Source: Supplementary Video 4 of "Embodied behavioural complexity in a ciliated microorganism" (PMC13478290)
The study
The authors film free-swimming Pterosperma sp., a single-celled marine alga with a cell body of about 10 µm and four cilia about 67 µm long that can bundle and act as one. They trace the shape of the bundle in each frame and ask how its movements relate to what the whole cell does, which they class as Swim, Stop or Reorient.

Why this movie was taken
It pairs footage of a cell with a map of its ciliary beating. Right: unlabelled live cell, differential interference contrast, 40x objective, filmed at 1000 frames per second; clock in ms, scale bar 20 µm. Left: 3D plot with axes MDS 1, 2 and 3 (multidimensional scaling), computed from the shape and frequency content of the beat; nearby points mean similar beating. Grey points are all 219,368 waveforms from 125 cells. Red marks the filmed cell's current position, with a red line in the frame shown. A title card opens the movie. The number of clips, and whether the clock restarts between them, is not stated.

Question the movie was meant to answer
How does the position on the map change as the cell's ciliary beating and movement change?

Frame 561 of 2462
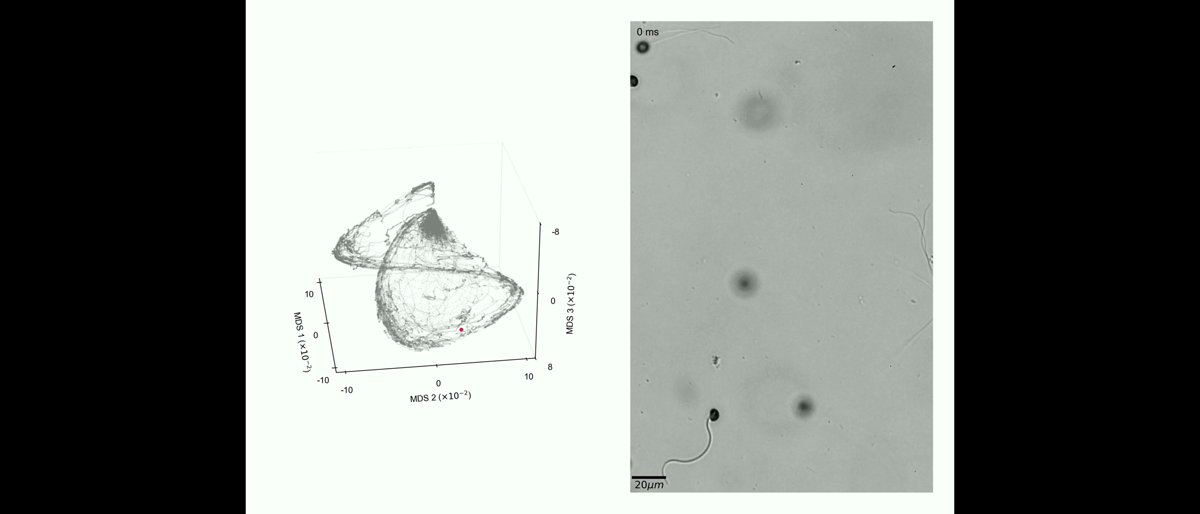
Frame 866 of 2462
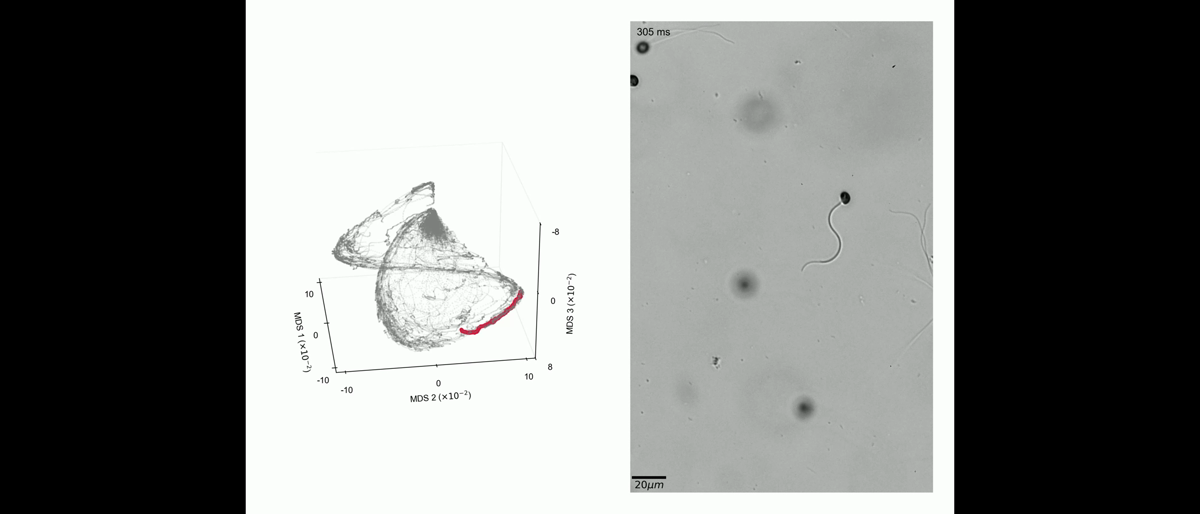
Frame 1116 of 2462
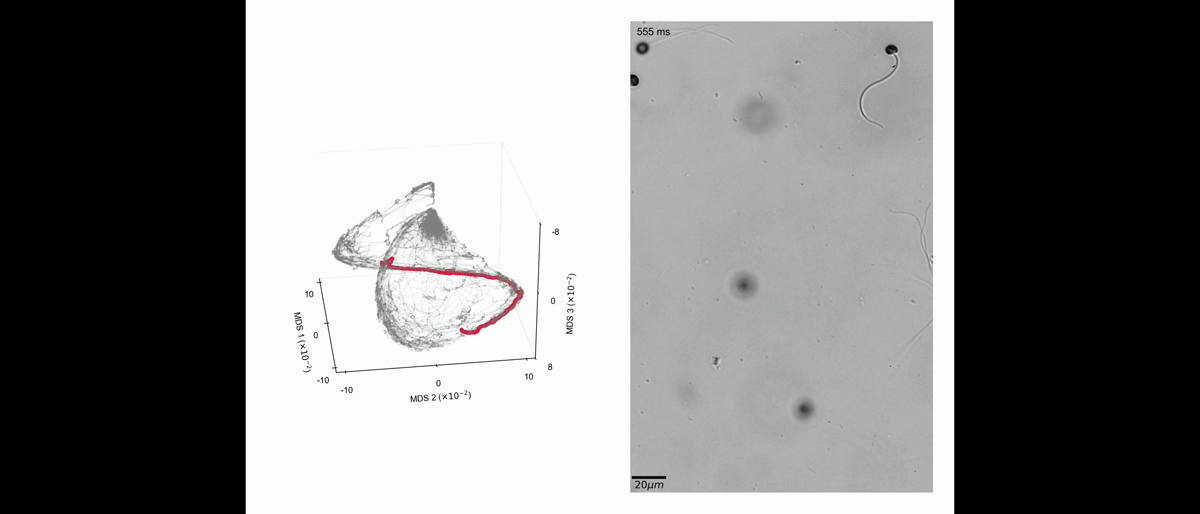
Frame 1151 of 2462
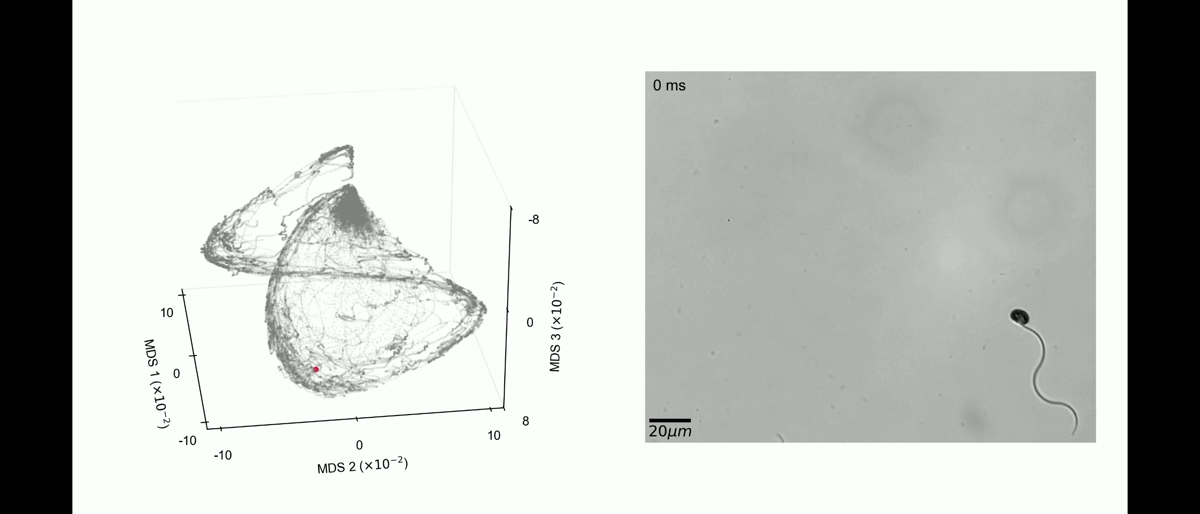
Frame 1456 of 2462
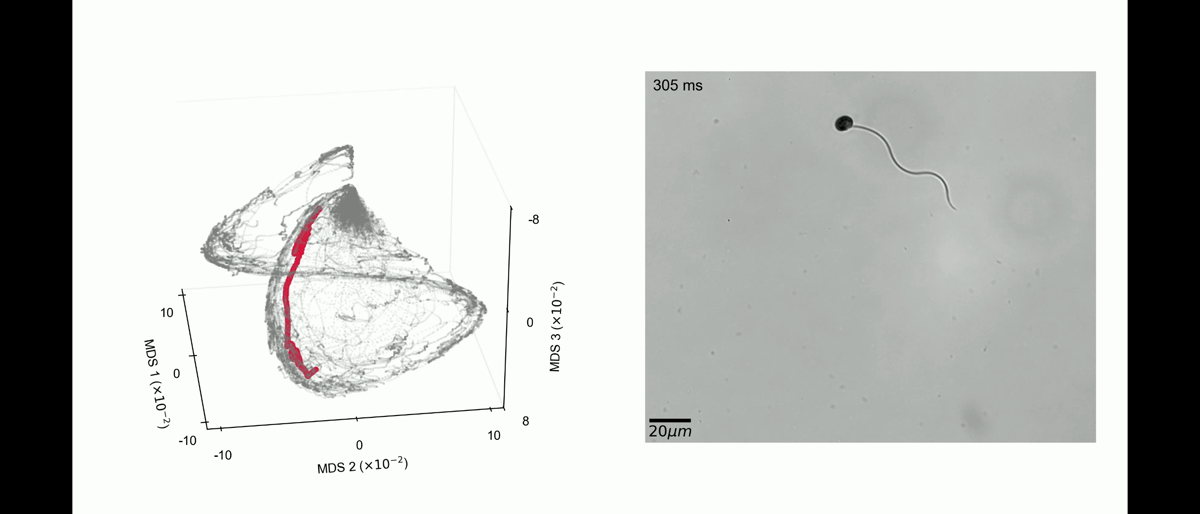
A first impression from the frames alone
Bends may travel at a nearly fixed speed, so the rhythm at the base sets the wavelength. Multiplying the frequencies and wavelengths in the notes gives similar wave speeds for very different beats. Cell 1 gives about 4.4, 3.4 and 3.0 mm/s (71 Hz x 62 µm, 60 x 56, 46 x 66). Cell 2 gives about 4.1 to 4.6 mm/s (110 x 37, 145 x 32, 150 x 30). Cell 4 gives about 3.4 mm/s (80 x 43), then at least 3.0 (35 Hz at twice the wavelength or more). Frequency varies about fourfold but wave speed only about 1.5-fold, so wavelength falls roughly as frequency to the power -0.7. A passive elastic filament driven in viscous fluid should show a much weaker dependence, about -1/4. Inference: the shaft passes bends on at its own pace, perhaps limited by how fast dynein switching spreads, and the cell selects a beat mainly by retiming the base. This would also help explain why the pooled beats form a thin sheet. The start of clip 1 is an exception, because wavelength and frequency fall together there. Wavelengths were measured along the bundle's span, so deep bends understate speed along the contour.

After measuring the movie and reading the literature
Bends keep steady speed only in fast beats
In three algal cells beating faster than about 80 times a second, quicker beats had shorter waves so bends travelled at a roughly steady speed, as the source paper's own frequency-wavelength plot implies, but in two other cells that slowed below this rate the bends travelled clearly more slowly.

The first reader proposed that bends run along the bundle at about one speed, so that the rhythm at the base sets the wavelength. As a general rule this fails. The reader's own refutation, a bend speed that follows frequency, is met in one of the three cells named, and speed falls in a second.

I traced each bundle and measured wavelength along its contour. Frames are 5 ms apart, so beats above 100 Hz alias; I unfolded them by the direction of travel. Synthetic waves sampled the same way were recovered to within 2.5%.

Cell 1 slows from 72 to about 43 Hz while its wavelength barely changes, 54 to 57 µm, so its bends slow from 3.9 to 2.5 mm/s. Cell 4 drops from 80 to 37 Hz; its wave lengthens from 48 to 66 µm, far less than proportionally, and speed falls to 2.5 mm/s. Cell 2 fits the proposal: from 83 to 152 Hz its wave shortens from 48 to 30 µm at 4.0-4.6 mm/s. Two Video 3 cells behave like cell 2, at 3.4-4.4 and 4.9-5.3 mm/s. So near-steady speed holds in three of three cells followed over a wide range of fast beats, each with its own speed, and in none of two followed below 80 Hz.

I do not claim a shared threshold. The authors' path for one Video 3 cell stays near-linear down to 50-60 Hz, and their path for another shows speed falling as frequency rises, opposite to my trace. The Video 2 cell holds its wavelength already at 84 Hz, with a wave only about 0.7 of its traced length, which also counts against cilium length as the cap.

Cause is untested. Within cells, amplitude predicts wavelength as well as frequency does (R2 0.89 and 0.87), and the two are strongly correlated. Multiplying frequency by wavelength cannot show that the base is in charge. Altered viscosity, ATP or basal timing would be needed, and none is available here.

The part that survives is the source paper's main result: an approximately linear relation of frequency to wavenumber for swimming beats, drawn in Fig. 3h, Supplementary Fig. 6 and Video 3. What I did not find stated is the slower bend speed in slow beats, although Fig. 4a is compatible with it. Even that resembles Chlamydomonas axonemes, which keep their wavelength over tenfold changes in frequency. What is left as new is one cell slowing by about 40% at nearly constant wavelength. A useful check would replot the authors' 125 cells as bend speed against frequency, cell by cell, with amplitude and cilium length included.

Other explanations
1. Shaft passes bends on at a fixed pace; the base selects the beat (first reader). For: 3 of 3 cells over a wide range above 80 Hz. Against: 2 of 2 cells below it; also, speed = f x wavelength is kinematics and cannot show which is the cause. Basal timing was never perturbed. General rule 0.05; only for fast beats 0.3.
2. Amplitude, not frequency, goes with wavelength. For: wavelength is steady where amplitude is steady (cell 1, 0.81-0.93 rad) and shortens where it falls (cell 2, 0.76 -> 0.24; Video 3 cell, 0.64 -> 0.12). Against: cell 4 changes wavelength at similar amplitude (0.80 -> 0.85). 0.35 as a main part of the cause.
3. Cilium length caps the wavelength. For: cell 1 wave is about 0.85 and cell 4 slow wave about 0.9 of traced length; Chlamydomonas axonemes keep wavelength/length 0.97 +- 0.08. Against: the Video 2 cell at about 0.7; cell 4. 0.25.
4. Passive driven elastic filament (-1/4). Against: -0.70 to -0.83 in three cells and -0.10 in cell 1; only cell 4 (-0.4, two states) is near. 0.05.
5. Aliasing or tracing error. For: 200 Hz sampling; unfolding assumes base-to-tip travel. Against: synthetic control; authors' scalogram for the swim-modulation cell shows about 80 -> about 180-190 Hz; cell 1 and cell 4 stay below 100 Hz. 0.03.

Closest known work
PMC13478290 (source, opened): the nearest. Same cells, same linear f-k relation for swimming, 125 cells. Not stated in what I read: the fall in bend speed in slow beats. 
PMC12242449 (passages opened): Chlamydomonas axonemes; frequency varies about tenfold under ATP, temperature and viscosity while wavelength stays near axoneme length (0.97 +- 0.08). Same as cell 1; differs in comparing axonemes under imposed conditions rather than one live cell. 
PMC10063217 (passages opened): curvature-control model of sperm waveforms; a possible mechanism, no such relation in the passages read. 
Left as new: only that one live cell (cell 1) slows by about 40% at nearly constant wavelength, a departure from the paper's linear summary.

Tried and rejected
Frame-to-frame curvature correlation in clip 4 gave 2.0-6.2 mm/s, varying with beat phase; not used, though it shows that instantaneous bend speed is far from uniform or that this estimator is poor. The first trace of clip 4 failed in some frames and was redone. Clip 3 (reorientation) was traced but not fitted; Video 2's and Video 3's reorientation clips were not traced. Dropped: cell 2 windows at 99-101 Hz; Video 3 swim-modulation windows in transition, including one at 35 Hz, 59.7 µm, 2.1 mm/s with R2 0.40, which would have favoured a fall in speed. Two retained Video 3 Swim-Stop windows fit only moderately (R2 0.56-0.74) and one at R2 0.36 was left out of the regression. Fig. 3c could not be digitised and was judged by eye. Not testable here: ATP, viscosity, basal timing, cilium length, the 125-cell traces. The thin-sheet claim was not tested. My first version claimed two regimes split at 80 Hz with cilium length as likely cause; the checks do not support that breadth.

